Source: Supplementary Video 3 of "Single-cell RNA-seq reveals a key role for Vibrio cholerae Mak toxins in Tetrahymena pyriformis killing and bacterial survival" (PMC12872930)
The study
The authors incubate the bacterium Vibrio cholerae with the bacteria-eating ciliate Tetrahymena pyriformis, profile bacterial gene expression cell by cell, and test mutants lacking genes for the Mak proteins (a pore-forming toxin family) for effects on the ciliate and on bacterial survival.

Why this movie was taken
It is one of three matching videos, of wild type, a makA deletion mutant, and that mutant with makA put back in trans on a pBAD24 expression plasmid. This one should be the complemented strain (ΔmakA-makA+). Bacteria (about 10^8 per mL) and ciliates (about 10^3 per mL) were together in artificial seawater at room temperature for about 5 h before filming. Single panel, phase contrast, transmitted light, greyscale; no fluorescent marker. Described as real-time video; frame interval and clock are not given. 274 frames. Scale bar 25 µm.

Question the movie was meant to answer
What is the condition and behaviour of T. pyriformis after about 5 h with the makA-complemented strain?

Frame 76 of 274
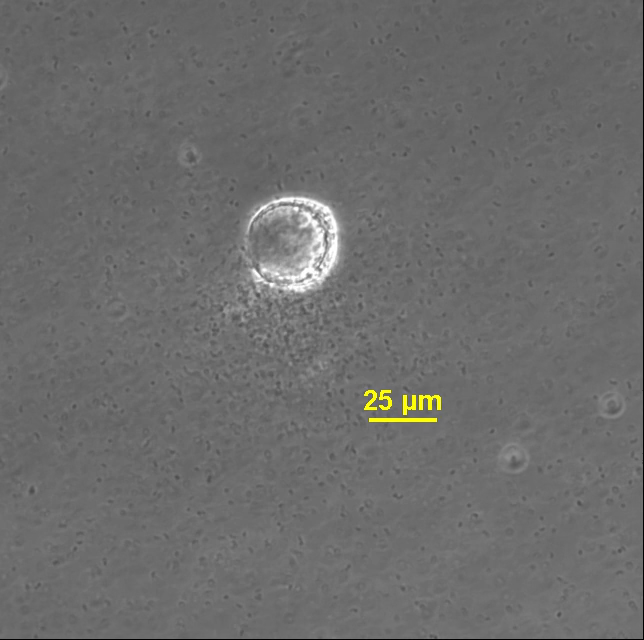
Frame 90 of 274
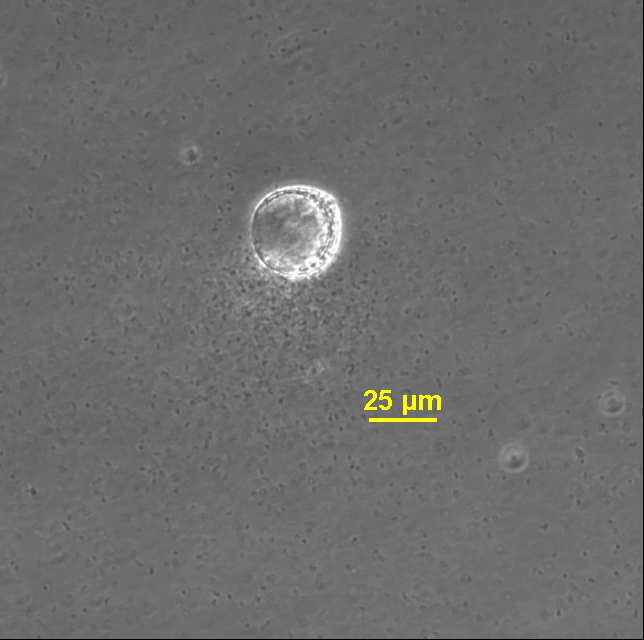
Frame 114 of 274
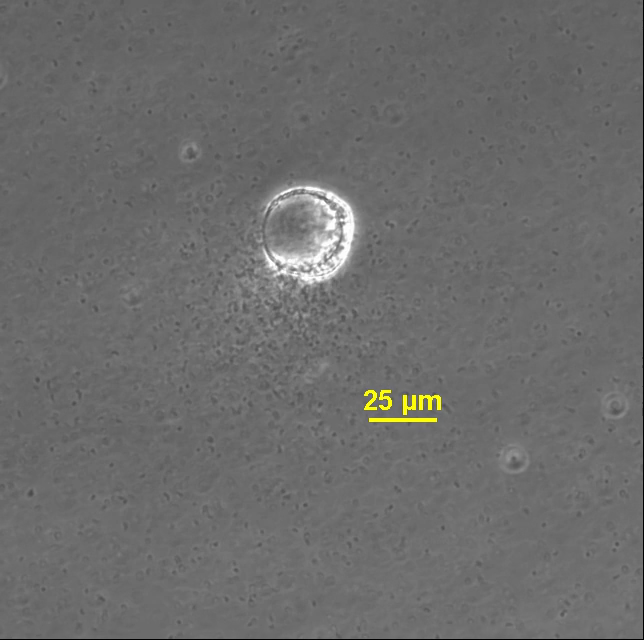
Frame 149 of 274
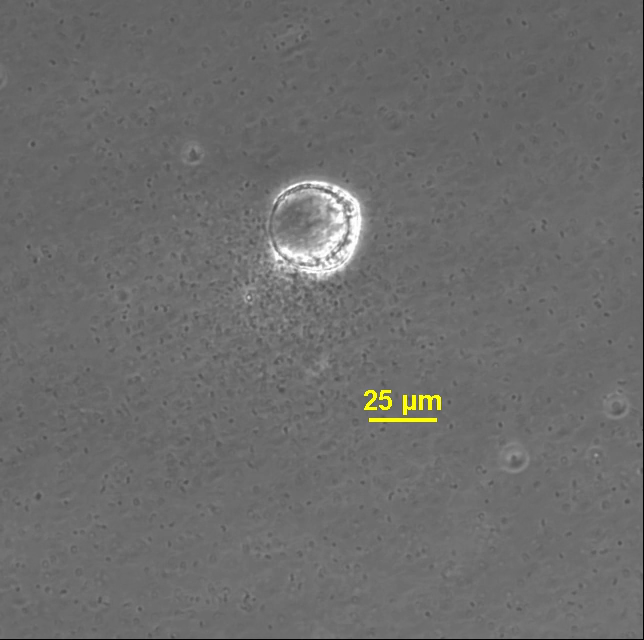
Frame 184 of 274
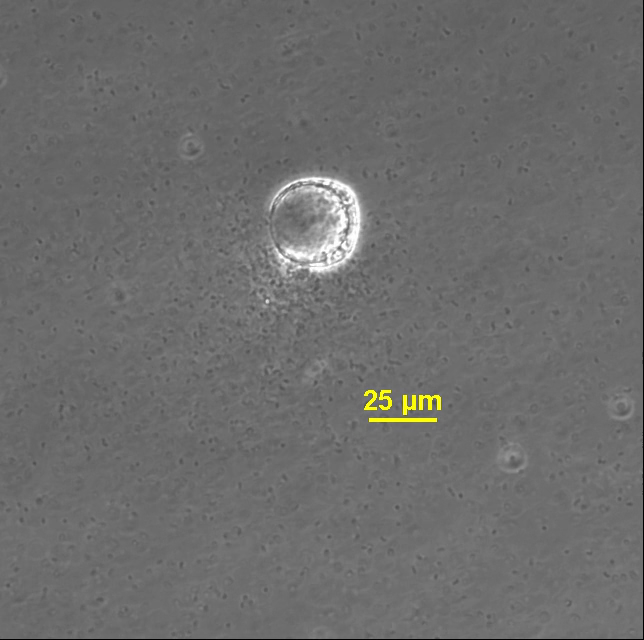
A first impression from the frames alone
A bright, irregular spot on the cortex sits where the bacterial crowd meets the cell. From about frame 71 a bright, ragged feature is often visible at the crowd-facing junction of thin rim and cytoplasm (clear around 86-102, 141-149, 211 and 266-274). It shifts around the cell in the same sense as the cap, and the densest bacteria and pale haze begin next to it. It could be the oral apparatus, the cytoproct (where Tetrahymena egests vacuole contents) or a localized cortical injury. Such a site would give the body-fixed source or current that the notes inferred from the turning crowd but could not locate. Phase halo and tilt could exaggerate the brightness.

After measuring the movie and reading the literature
Bacterial crowd follows one side of dying ciliate
In the one swollen, poisoned ciliate filmed, a bright flickering patch on its edge turns with the cell, and the cloud of bacteria on that side turns too but late, as if following something fixed near, though perhaps not exactly at, the patch.

This rests on one cell and one swing of rotation. The tests that would settle the cause (a membrane-impermeant dye, a marker for mouth or cytoproct, a non-chemotactic strain) cannot be done on the movie.

The cell is swollen and rounded, with a thin-walled side, a thick cytoplasmic crescent and bacteria crowded on one side. The bright ragged patch at that margin is real and belongs to the cell. Using texture on the opposite rim to measure rotation, the cell turns about 29 degrees and back, and the patch follows with slope 0.97, r = 0.94 and no delay. It is present from frame 1 and becomes clearer near frame 60, perhaps through focus or tilt. It is not uniquely bright: a bare shoulder is brighter. Its flicker is stronger than elsewhere on the margin, but bacteria just outside account for part of it, and no regular beat was found.

The crowd turns with the cell, but late: by 8, 18, 26 and 44 frames from near to far. I first took that pattern as a signature of a source. A null model in which the turning cell drags a passive cloud while drifting gives 18, 34, 38 and 40 frames, so the pattern alone does not decide. The size of the swing is more telling: 23-27 degrees at every distance, where dragging predicts 20 falling to 9.5. A body-fixed source with delayed relaxation fits best in 4 of 4 rings, though with more free numbers. A crowd fixed in the dish fits poorly.

The fitted source does not coincide with the patch. It lies about 15 degrees, roughly 5 micrometres, towards the thick cytoplasm, while the flicker peak lies within 8 degrees. The crowd also fails to strengthen when the patch brightens. So the side is supported; the spot as source is not shown.

Bacteria near the cell change faster between frames than those on the bare side, consistent with swimming or stirring. An earlier apparent fixed step length was a filtering artefact and is withdrawn. No steady current was resolved.

It does not repeat: 0 of 2 wild-type swollen cells have a crowd, one despite a marginal bleb, and the makA-mutant movie has only healthy cells. The paper mentions neither patch nor crowd in the passages read, although Supplementary Fig. 2d shows a similar haze, possibly the same cell. Gathering at leaking cells is a known kind of event.

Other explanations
1. Patch is a halo or body-fixed shoulder that merely lies near the crowd: about 35%, compatible with a separate source on that side. For: brighter shoulder elsewhere, changes near focus shifts, 15 deg offset. Against: flicker above the adjacent crowd's.
2. Beating oral or body cilia cause the flicker and stir or trap bacteria: about 20% as cause of the crowd. For: ragged fringe changing each frame; the cell moved about 72 px, and relative to debris towards 65 deg, roughly opposite the patch. Against: windowed drift directions scatter 19-166 deg; no steady current resolved and displacement biases differ between halves; no periodic beat. Bacteria decorrelate within a frame, so a current is not excluded.
3. Earlier-released cloud dragged by rotation plus drift: about 20%. It reproduces a distance-growing lag, but predicts ranges of 20, 15, 12, 9.5 deg where 23, 23, 27, 24 are seen, and fits worse. Nearby walls and other flows are not modelled.
4. Crowd fixed in the dish while the cell drifts: under 5%; zero-lag correlation with rotation 0.0, residual 5.8-8.2 deg.

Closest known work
Nearest opened: PMC12423644 (opened in passages): simulated bacterial chemotaxis in changing gradients, naming nutrient pulses from lysing algae and Vibrio. Same: bacteria following a changing release. Differs: simulation, no ciliate, no rotating cell. What would be left as new: a one-sided crowd tracking a body-fixed side of a swollen ciliate, in one cell.
PMC12872930 (source, opened in passages): same cells and killing; patch and crowd not described.
PMC6985070 (opened in passages): review of Vibrio and protozoa; retrieved passages do not describe bacteria gathering at a damaged ciliate.
PMC11666058, PMC13763866, PMC8617504 (search abstracts only): bacterial clustering around nutrient-releasing marine particles; Vibrio anguillarum foraging in patchy nutrients; the Mak pore-forming toxin. None shows a site on a ciliate.
From memory, unchecked: marine bacteria swarming at lysed protozoa and algae, a likely direct precedent not found in the index.

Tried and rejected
- My earlier claim that crowd bacteria show a ring of fixed step length is withdrawn: with a longer background window (81 instead of 15 frames) the lag-1 ring vanishes and correlation peaks at zero. Only faster decorrelation survives.
- Lag growing with distance as a proof of a source: drag plus drift gives it too; model fits used instead.
- Velocimetry for a feeding current: correlation about 0.08 in the crowd, unusable; ensemble biases unstable between halves; one run returned nothing.
- Inner-rim maximum as marker: r 0.50.
- Propulsion away from the patch: net direction only, windows scatter.
- Periodic beating: none.
- Patch brightness driving crowd strength: no relation.
- Crowd in wild type: fluctuation 1.2-1.7 near the left cell against 0.9 far away, no visible lobe.

